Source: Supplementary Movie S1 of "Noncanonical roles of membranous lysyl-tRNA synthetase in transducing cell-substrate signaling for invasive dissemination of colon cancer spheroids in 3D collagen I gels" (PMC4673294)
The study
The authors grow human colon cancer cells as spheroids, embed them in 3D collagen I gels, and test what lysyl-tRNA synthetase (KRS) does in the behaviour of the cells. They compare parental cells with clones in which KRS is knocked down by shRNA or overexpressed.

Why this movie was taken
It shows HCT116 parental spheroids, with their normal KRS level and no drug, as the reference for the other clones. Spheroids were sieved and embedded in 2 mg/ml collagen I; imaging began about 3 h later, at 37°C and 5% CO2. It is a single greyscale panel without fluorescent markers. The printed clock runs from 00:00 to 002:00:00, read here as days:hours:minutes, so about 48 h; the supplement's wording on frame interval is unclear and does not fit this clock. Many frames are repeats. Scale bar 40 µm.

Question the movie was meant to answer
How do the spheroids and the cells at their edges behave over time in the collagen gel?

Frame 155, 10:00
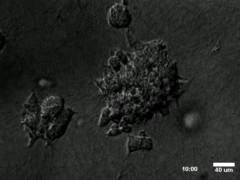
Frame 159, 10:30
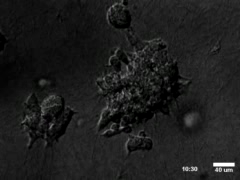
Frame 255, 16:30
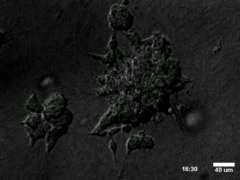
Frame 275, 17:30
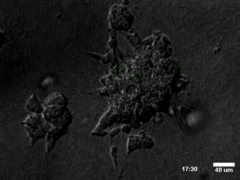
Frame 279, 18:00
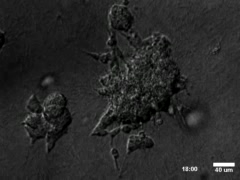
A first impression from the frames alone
Two of three departures begin as rounded bodies coming out first, while the longest thin processes yield no cell. Seen: the later spindle cell first appears as a rounded body pushed out of the strand's side near 11:30 and lying clear by about 12:00. Its tether is visible only later and its long front process by 16:30. The pair also starts as two rounded flank cells around 10:00 that taper afterwards. In contrast, the roughly 40 µm flank spike at 12:30-15:30, the flank spike torn off near 34:30 and the process over 50 µm long of the smallest cluster at 40-41:30 bring no cell body out. The wedge-released spindle is the exception. Established: mesenchymal invasion is usually described as protrusion first, adhesion, then body. Inference: departure here may depend more on local rounding, squeezing out or a division that places a daughter outside than on the reach of protrusions. The number of events is very small.

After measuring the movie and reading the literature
Escaping cells lead with arms or rounded bodies
In this movie one of three departures from the clump came out as a rounded body that grew its long arm afterwards, while the other two, including the pair said to do the same, had an arm out first, so it shows a mix of exit styles and not a body-first rule.

The decisive tests (finer 3D imaging, nuclear label, blinded count of all exits) could not be run, and the measurement of body size failed. What follows rests on looking at one picture per half hour in one plane.

Cells leaving a spheroid in collagen are usually thought to reach first and pull the body after. The first reader saw two of three departures begin as rounded bodies while the longest processes gave nothing. I count one of three body-first and two of three protrusion-first.

One departure stands. A rounded body sits on the lower strand at 9:30-11:00; at 11:30 a blunt cone shows below; at 12:00 a round body of about 16 µm lies free; its front process is long only at 16:30-17:00. That it is one cell passing the strand is inferred. A division or hidden tip is possible.

The pair was mis-read. Two rounded cells do bulge from the flank at 10:00, but they taper while attached. One sends a leftward spike: about 8 µm at 12:30 and 15-17 µm at 13:30 with the body front fixed, at both thresholds. After that the thresholds disagree, and at 17:00-17:30 one puts the body close behind the tip, so the later course is by eye: a spike of about 35-40 µm, the body moving along it at 18:30-19:30, and two bodies by about 20:30. Whether one cell divided is unresolved. The wedge cell also leads with a taper.

Two of the three barren processes were checked and both shorten without a body; the third was not examined. A long process is therefore not sufficient; that does not make reach unimportant.

Five other movies were viewed, not fully scored. No clear body-first exit was recognised. S12 shows a long process, then a rounded cell outside within about 30 minutes; S6 shows spiked leaders and an external spindle that rounds up; S7 a short tapered exit; S17 is ambiguous; S2 showed no clear departure. So a round cell outside need not have left round.

The paper reports dissemination and attributes it to adhesion and traction, without exit order in the passages read. Fig. 4A shows U0126 spheroids with many processes and 0/24 disseminating. Fig. 5 and the Fig. S4 image were not opened. Mixed rounded and elongated exit is already described in pancreatic and ovarian spheroids. What remains new is the order of events in one cell. The cause is untested.

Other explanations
1. Body-first or squeezing-out as the main route (first reader): about 7%. For: lower spindle (1 of 3); rounded bulges at the pair's flank. Against: 2 of 3 S1 departures are protrusion-led, as are clear exits in S6 and S12.
2. Division placing a daughter outside, lower spindle only: about 20%. For: rounded refractile body beforehand, two outlines at f175. Against: the upper outline fades as the lower appears and sizes look similar (about 14 and 16 µm by eye). The deciding test (areas, or a nuclear label) was not obtained.
3. The pair's two bodies arise by division of one departed cell, against two cells moving together: about 60%, unresolved without nuclei; either comes after the spike-led exit.
4. A hidden protrusion out of focus or inside the 30-min gap before the lower body: about 40%, cannot be excluded.
5. Artefact (repeats, drift, splice): under 5% for the events; repeats only coarsen timing.

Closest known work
Nearest opened: PMC7281339 (passages): BxPC-3 pancreatic spheroids in collagen show collective and individual migration, single cells either mesenchymal with filopodium-like spikes or amoeboid without protrusion. Same: both kinds of cell leave an epithelial spheroid. Differs: cell type, stellate-cell co-culture, mode scored and not order of events. 
PMC3938721 (passages): ES-2 ovarian spheroids in collagen, about 40% spherical amoeboid and about 60% elongated invading cells; mDia2 and ROCK change the mix. Same: mixed egress. Differs: cell type, perturbation, shape scored outside. 
Abstract only, not opened: PMC10165398, PMC7887597, PMC4872764, PMC6089916. 
Left as new: only the order of events in one HCT116 cell (body clear at 12:00, long process at 16:30-17:00), n=1. Five searches found no paper scoring exit order in HCT116 spheroids; the search covers titles and abstracts only.

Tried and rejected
Tests the claim needs and their state: exit order by finer 3D imaging (not available); nuclei for division (not available); blinded count of every exit (not done); body areas before and after (a check failed before reaching them). 
Rejected: the pair as a body-first exit. Rejected: counting rounded free cells as rounded exits. Set aside: a check kymographs and automatic tip trace, which latched onto background (x=76-78 at some frames, jumping to 106 once the pair was detached). Set aside: a check values after 13:30, threshold-dependent. S7 cell at f447-595 considered as a repeat of body-first: short and tapered with a small tip, then a long rear tether, a partial parallel only.

